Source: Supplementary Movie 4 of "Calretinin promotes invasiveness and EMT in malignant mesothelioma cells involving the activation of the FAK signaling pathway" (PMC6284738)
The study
The authors use a lentivirus to overexpress the calcium-binding protein calretinin (CR) in human mesothelioma cell lines and compare these cells with unmodified (wt) cells in several tests, including scratch assays.

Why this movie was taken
It is one of four films of the invasion assay, one for each of two cell lines with and without extra CR. It shows SPC111 cells (biphasic mesothelioma) overexpressing CR. A confluent monolayer on a thin Matrigel coat was scratched to leave a cell-free gap, then gap and cells were covered with Matrigel (1 mg/ml), a basement membrane matrix. Single greyscale panel from an IncuCyte live-cell imager, with no fluorescent marker. One image every 2 h; the printed clock runs from day 0, 0:00 to day 3, 16:00 (88 h). Scale bar 300 µm.

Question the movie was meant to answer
Do these cells enter the Matrigel-filled gap, and if so how, how far and how fast?

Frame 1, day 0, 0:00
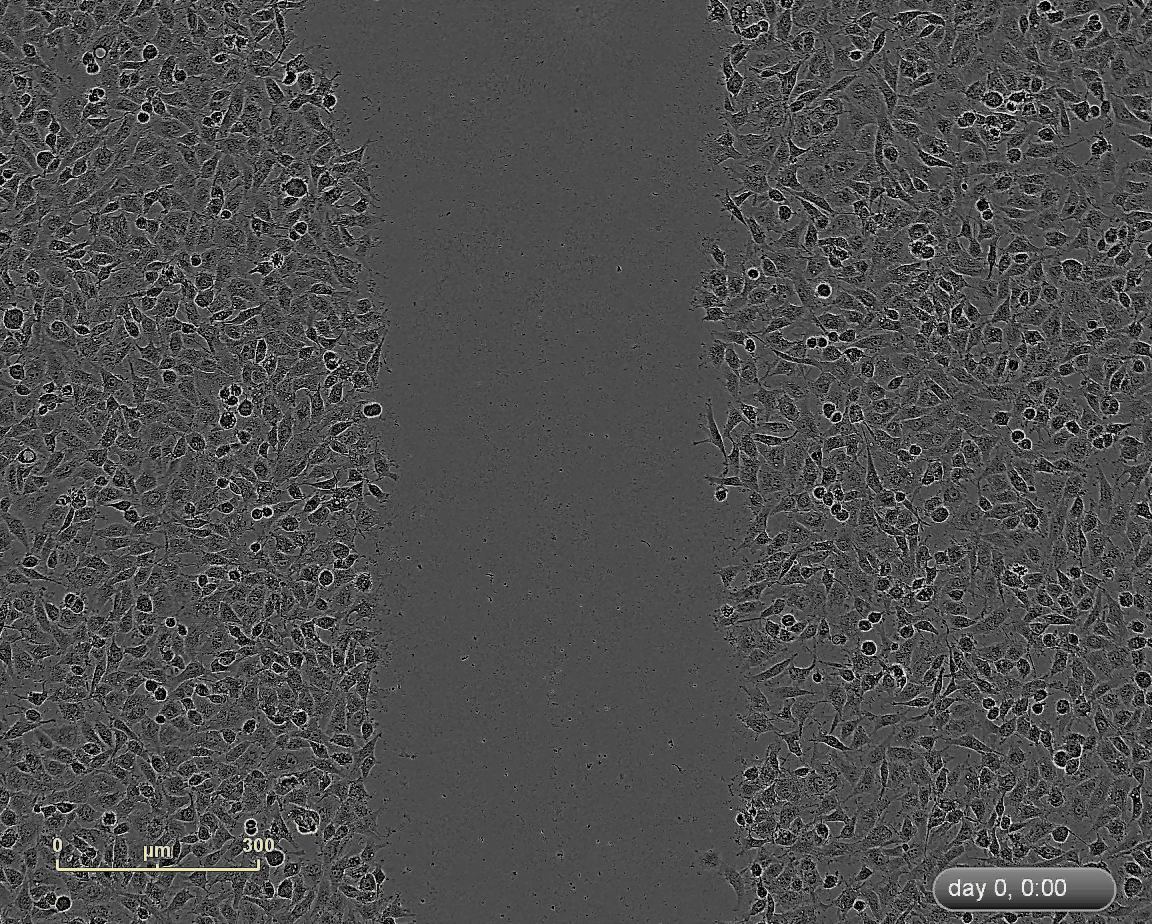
These are human mesothelioma cells, SPC111, descended from a tumour of the mesothelial lining. The line is biphasic, meaning it mixes epithelioid and spindle-like (sarcomatoid) character, and both shapes are visible here: polygonal, flattened cells packed beside tapered ones. The cells carry extra calretinin, a calcium-binding protein that buffers or senses cytosolic calcium and so could influence adhesion, the cytoskeleton and motility; nothing in this unlabelled image reports its level.

Scratching frees the margin cells from neighbours on one side, which normally lets them polarise, extend protrusions and crawl. Here the gap is filled with Matrigel, rich in laminin and collagen IV, so cells must squeeze through or degrade the matrix, or slip along the coated floor beneath it. The assay asks whether they advance as a sheet, strands or single cells, although division could also help fill space.

At time zero invasion has not begun. The gap, roughly 500 µm across, holds only small specks, probably scratch debris or matrix particles. Both margins are ragged, with a few pointed cells at the edge but no organised front. Scattered round, bright-rimmed cells, some paired, are probably dividing, loosely attached or dying; a single frame cannot separate these.

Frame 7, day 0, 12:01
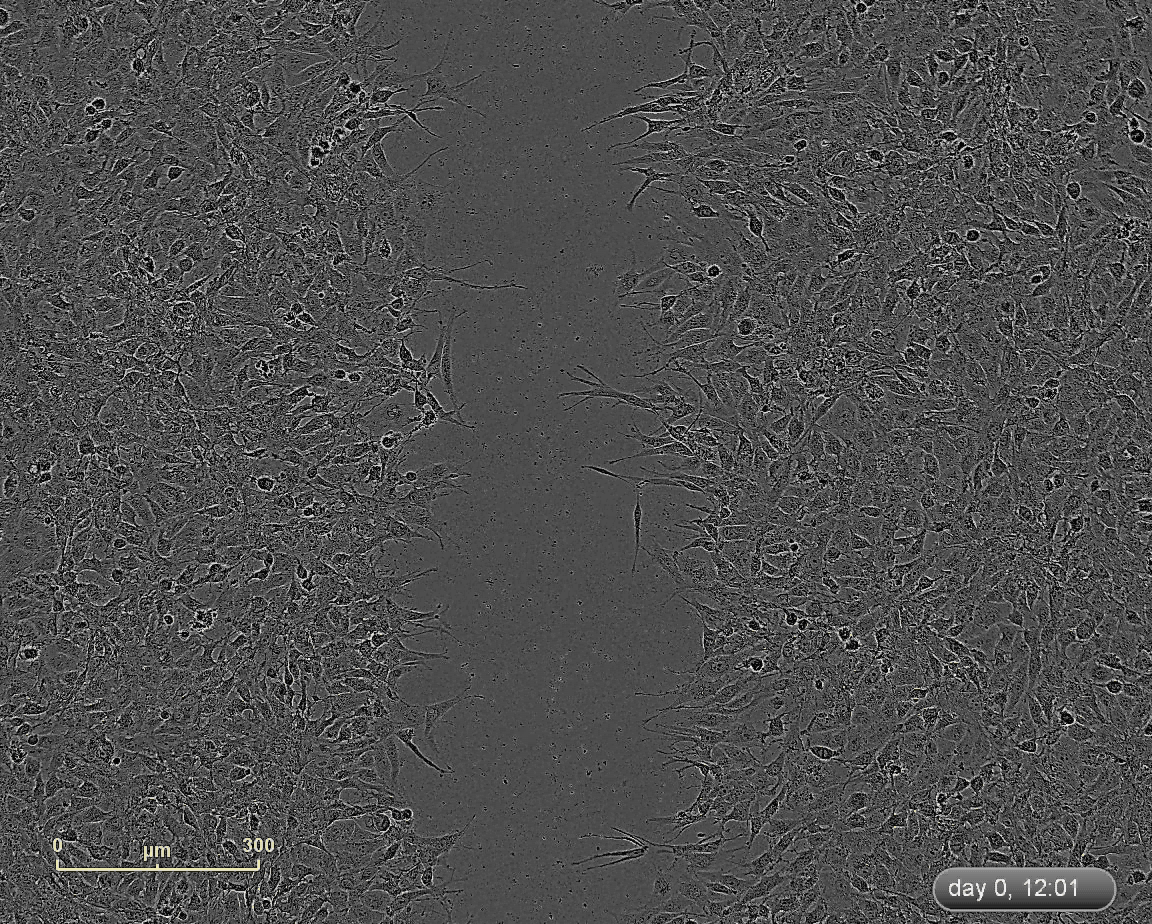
The cells have begun to invade, and they do so as loose, spindle-shaped leaders with others following close behind. Short protrusions appear at the margins within 2 to 4 h and become longer and more numerous from about 6 h. By 12 h many edge cells point into the gap with long, sometimes forked processes, and cells behind some of them lie in the same direction. The main margins have each advanced roughly 80 µm (about 7 µm/h), narrowing the gap to around 350 to 370 µm, with leading tips up to 100 µm or so further in. One spindle cell beside the margin is almost free of its neighbours.

This resembles mesenchymal migration, probably driven by actin protrusion and integrin grip on laminin. Whether the cells cleave the matrix, squeeze through it or follow the floor is not visible.

Many of the round, bright cells leave the monolayer within about 4 h, and most by about 8 h. That is too many and too soon for division alone; many were probably loosely attached cells that respread after handling, though some may have been lost.

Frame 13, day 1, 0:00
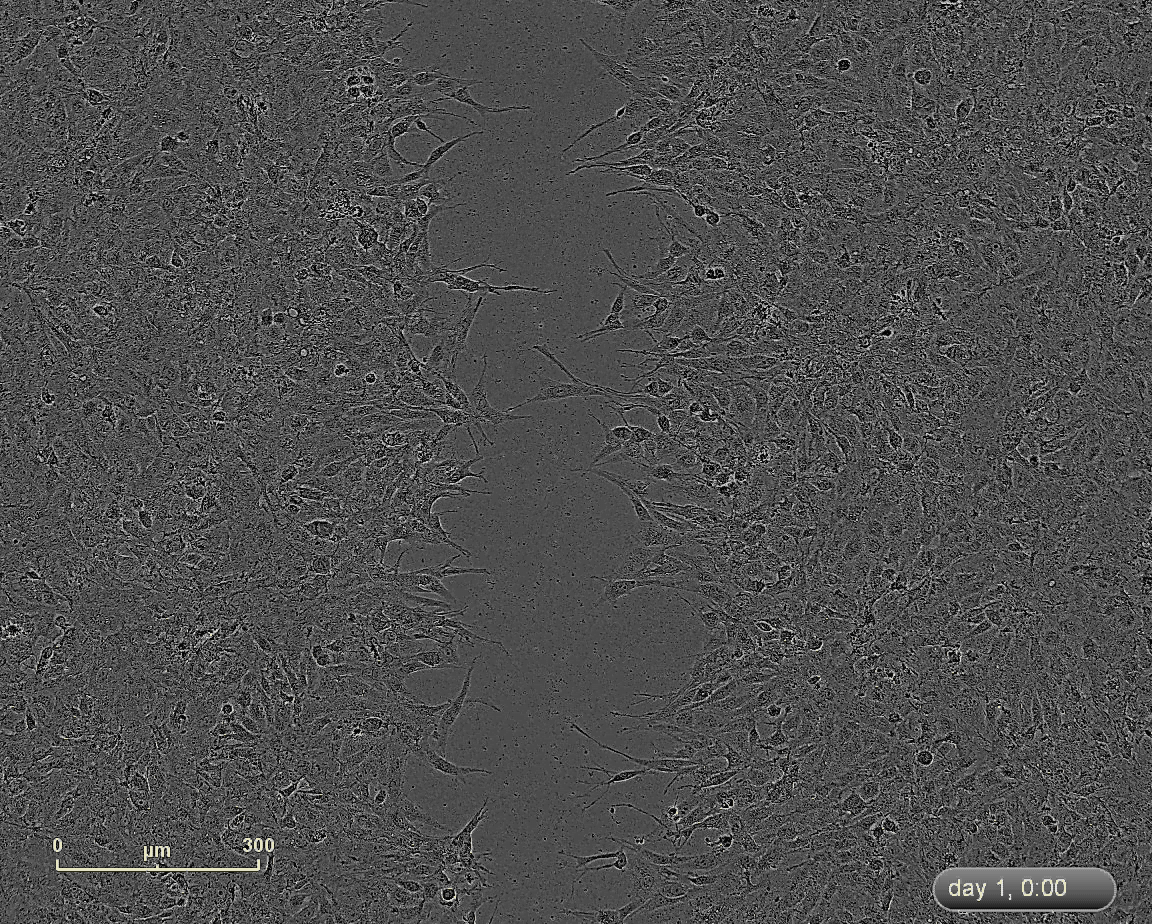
The cells keep invading, but the bulk margins slow down while leader cells pull ahead. Averaged along its length, leaders included, each margin gains about 40 µm in 12 h (3 to 4 µm/h, against about 7 before), leaving a gap near 290 µm; the backs of the bays gain only about half as much. Leaders seem to extend first and move their bodies later. One long process present at 12 h gains only about 35 µm at its tip, while cell bodies move out along its line. On the opposite side, a forked leader brings its body well into the gap, and by about 22:00 its process reaches or overlaps one from the facing margin, the first probable contact.

The spindle cell that looked almost free barely moves and is overtaken by the margin, so attached chains, rather than single cells, are doing the invading. Smooth concave edges between leaders suggest tension across connected cells; that tethering and matrix resistance probably slow the front, though neither is measured here.

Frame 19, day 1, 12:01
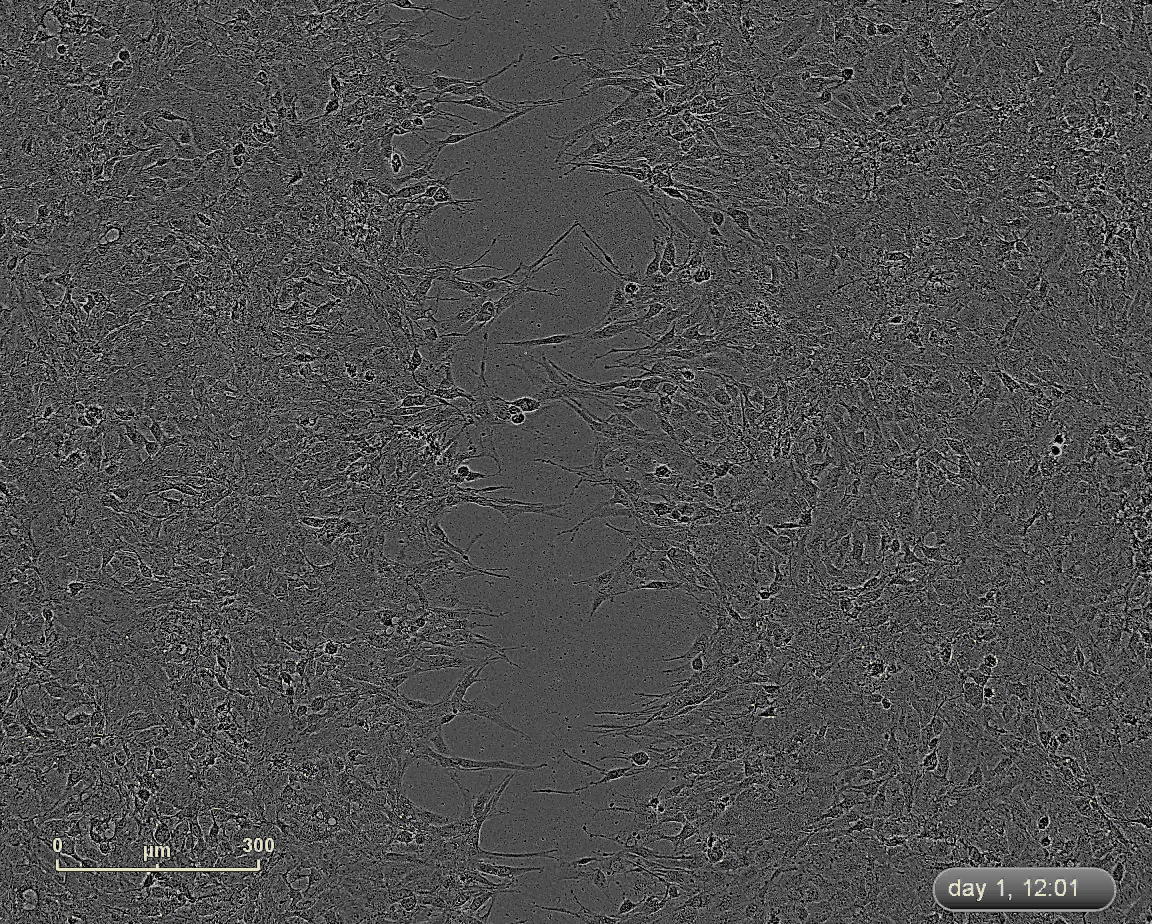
The invasion has become local: each bulk margin gains only about 20 µm in 12 h (about 2 µm/h), while leader strands keep reaching and begin to join the two sides. The broad concave bays between leaders hardly fill, which fits tethering and matrix resistance limiting the sheet. One leader, by contrast, drives its tip about 115 µm farther by 8:00 (roughly 14 µm/h), then stops close to processes from the facing margin, so even a leader moves in bursts. Beside it, one branch of the forked leader meets this tip at about 4:00 to 6:00, shrinks to a small bead and is pulled back by 8:00, a failed reach. Elsewhere, two thin processes converge tip to tip by about 8 to 10 h and remain there without their cell bodies following, so contact does not immediately make a path for bodies.

At the earlier probable contact, rounded, bright cells appear within the last 2 h, nearly spanning the narrow space between strands. They are probably dividing, though rounding from detachment or death is possible. In the monolayer, round pairs appear and are gone by the next image, as expected if daughters flatten after mitosis, so proliferation may be supplying cells behind the invading strands.

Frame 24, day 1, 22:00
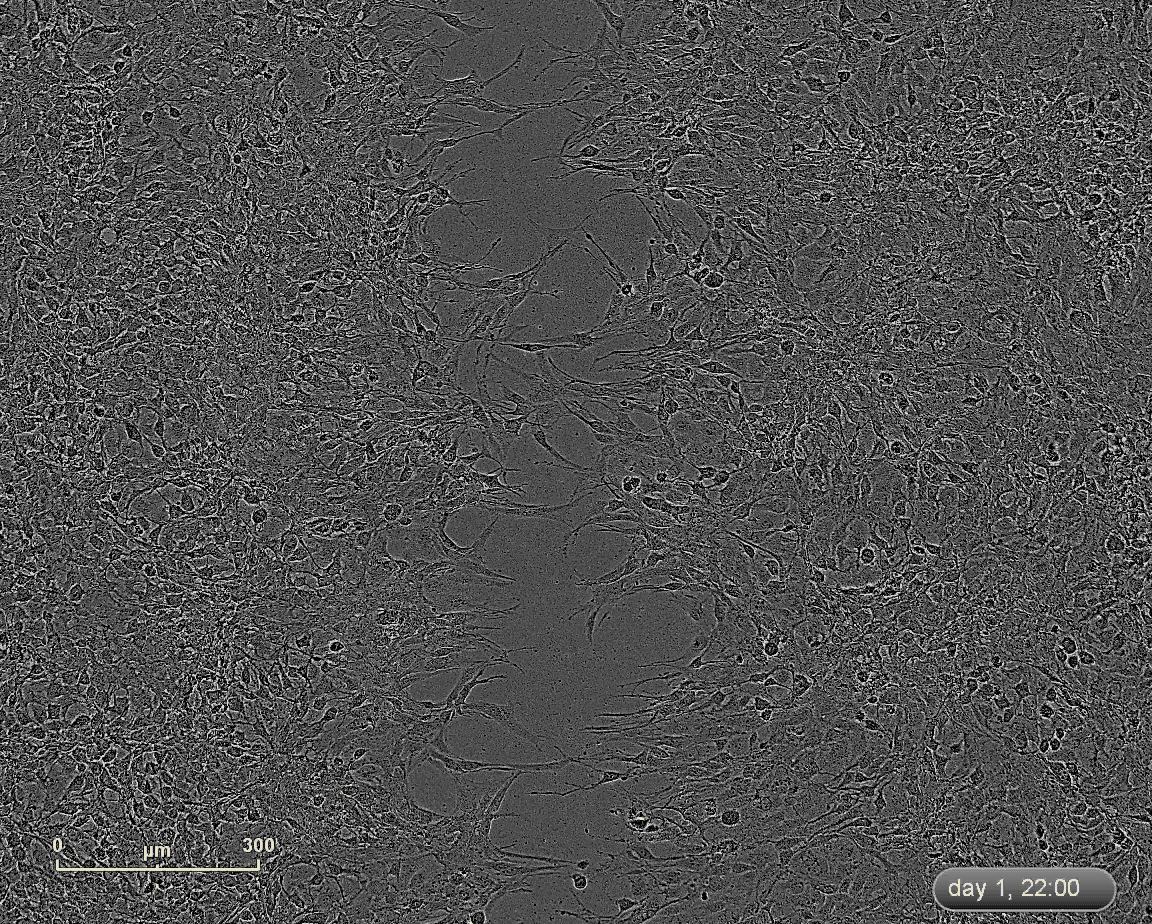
The invasion is now changing from reaching to bridging: opposing strands join at a few places, while the main margins and broad bays between them stay nearly still. The leader noted earlier now spans from one margin's strands to the other's, with a second cell body in line behind the first. Its tip no longer advances and its front body has moved only about 35 µm in 10 h. Higher up, a process from one margin runs unbroken to the facing cells by about 18:00. Lower down, another long process gains about 40 µm and meets or overlaps its counterpart. By contrast, the thin tip-to-tip pair still carries no bodies across, so a touch alone does not make a stable bridge.

The rounded cells at the first contact were still partly round at 14:00 and gone by 16:00, with elongated cells now lying there. That favours division and respreading over death. At the base of the tip-to-tip strand, another cell is round from about 12:00 to 16:00 and two small bodies lie in its place at 18:00, as expected of mitosis, so strands probably gain cells by division. One more rounded cell in the gap, round since about 18:00, has no clear fate yet.

The monolayer looks more crowded, probably from proliferation, although focus may contribute. Crowding alone is evidently not pushing the margins forward.

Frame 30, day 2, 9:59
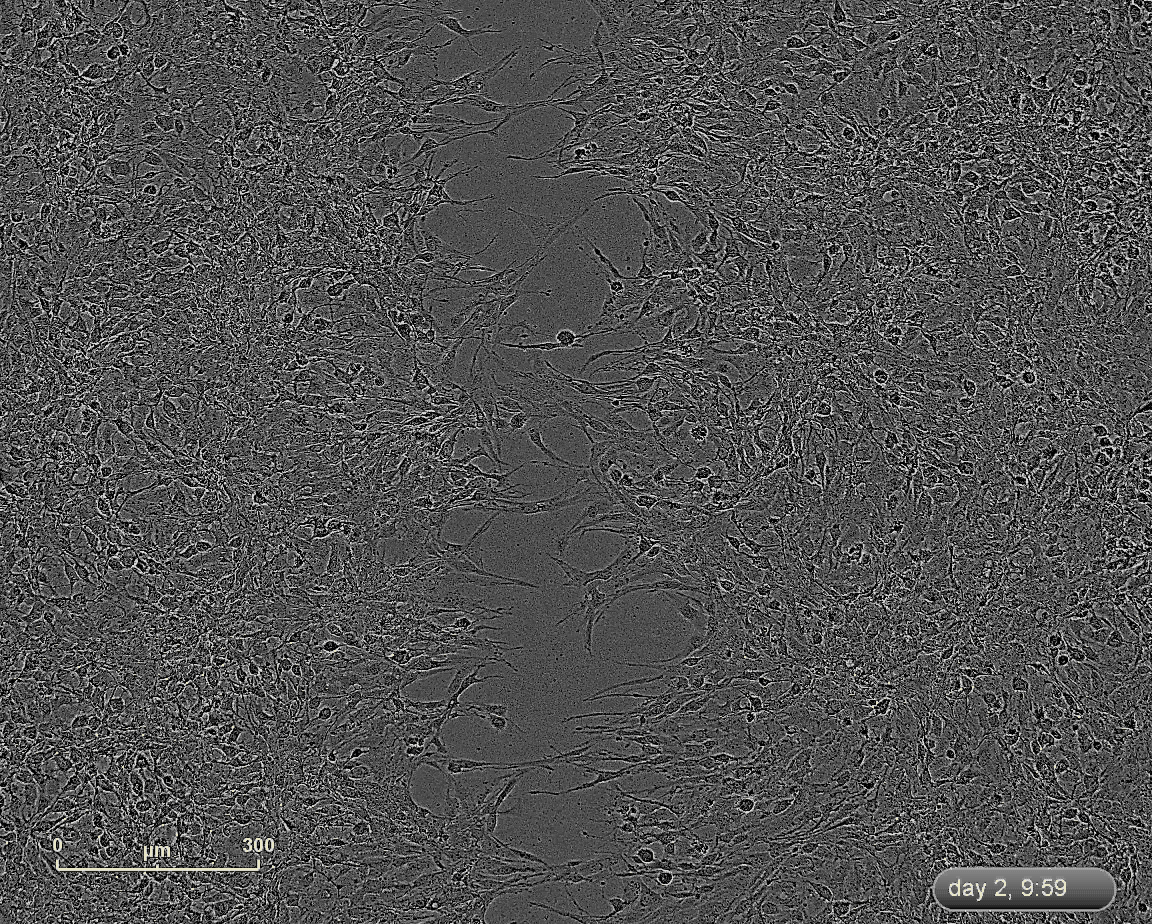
The invasion is still a bridging process, and some of the cells in the bridges now round up rather than crawl. In the two-cell strand spanning the gap, it is the following cell that thickens at 6:00, is spherical by 8:00 and is still round, while the front cell stays a spindle; the links on either side look thinner and less continuous. A spindle cell reaching into a lower bay also rounds near 8:00, and two hours later a smaller round body lies beside a flattening one, as expected of two daughters. That one is probably mitosis; for the first, mitosis, detachment and early death all remain possible. The round cell left in the gap from the previous evening spreads again from about 0:00 and lies elongated in a bridge by 6:00, so rounding in the strands can be reversible.

One member of the tip-to-tip pair slides past its partner at about 0:00 to 2:00 and runs about 85 µm farther, meeting a process from the facing margin. So that first touch did not permanently stop extension, but still no body has crossed. Farther along, processes from both margins gain roughly 40 µm and nearly meet.

The main margins and most bays hardly move, so crossing still depends on a few strands, as tethering or matrix resistance would predict.

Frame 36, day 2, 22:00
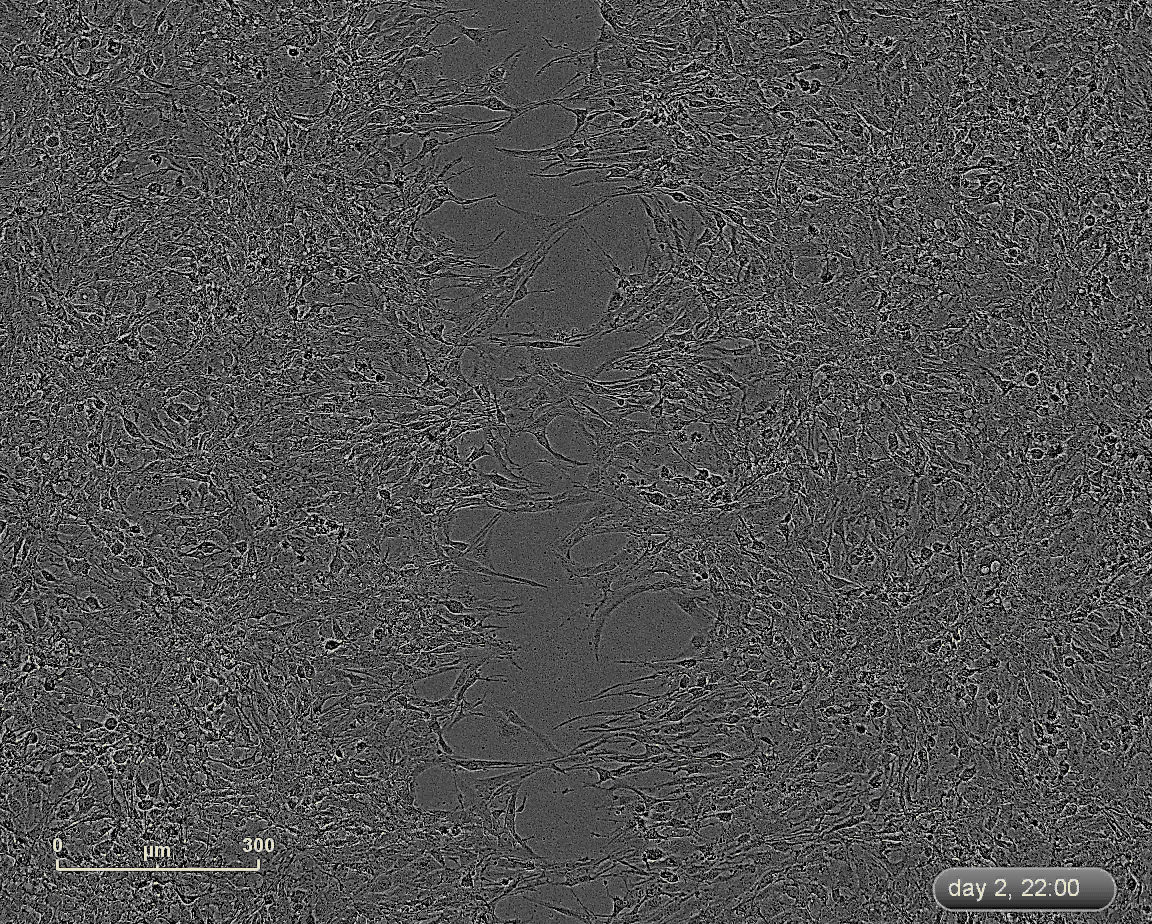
The strands that already span the gap are now being reinforced and linked, while the sheet behind them stays stalled. The rounded cell in the upper bridge does not respread. It stays a sphere until at least 14:00, and by 16:00 a small granular, spiky remnant sits in its place and stays there, while the front cell beneath it remains a spindle without advancing. Six hours or more round, then a remnant and no daughters, suggests death or loss of that cell rather than mitosis; the thin link to the far margin nevertheless persists. Likewise, one dark, rounded cell in the monolayer never respreads over these 12 h, suggesting a dying or loosely held cell.

The lower-bay cell flattens and by about 16:00 reaches the bridge beside it again, which it had already touched before rounding. The thin crossing process thickens from about 18:00, and elongated bodies now seem to follow it into the gap, probably using it as a track, although none has clearly completed the crossing. A fine side branch also runs between this strand and a pointed cell on the margin from which the strand started.

Most bays keep smooth, concave edges and a wide lower channel stays open. Tension along connected strands could hold those arcs, but resistance from the matrix remains an alternative.

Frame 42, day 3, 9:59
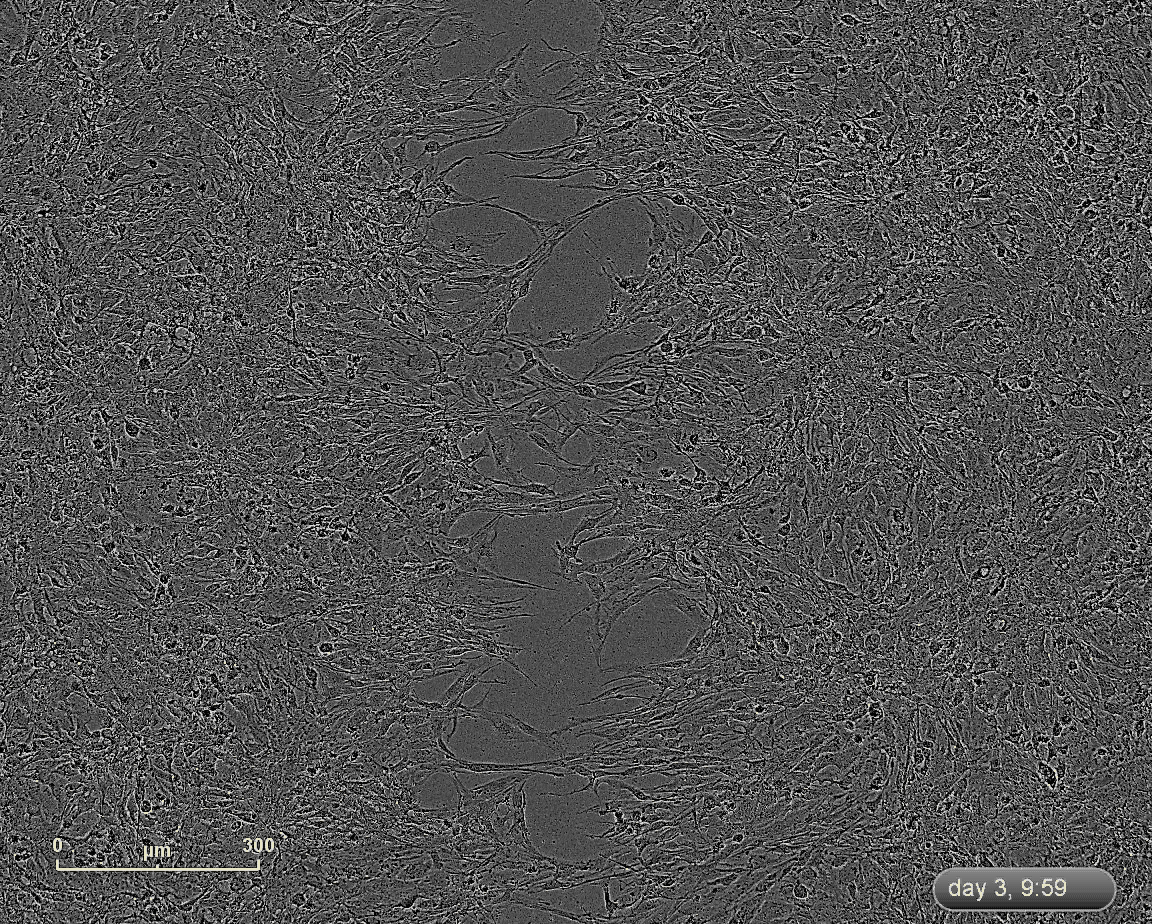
The strands now pull on one another as a connected network, filling the middle of the gap while the broader bays remain. The fine side branch of the crossing strand becomes a continuous link to the pointed cell on the margin of origin by about 2:00, and by 4:00 to 6:00 the once smooth strand is bent toward it in a Y, with a thicker body at the junction. The partner left behind in the tip-to-tip pair takes no part: it stays separate, and a space opens between its tip and the strand. That kink fits actomyosin tension carried through cell contacts, strengthening the tethering idea, although matrix resistance is not excluded. More elongated bodies now line the crossing strand, making it a cellular bridge rather than a lone process.

Below it, a bridging cell thickens near 6:00, a compact, bright group lies there at 8:00, and elongated cells have replaced it by 9:59. This sequence suits division inside the bridge, though daughters cannot be traced.

Bodies thicken the lower leaders and the arc bordering one bay, yet the wide lower channel stays open and the margins barely advance: invasion is strengthening existing routes more than moving the front.

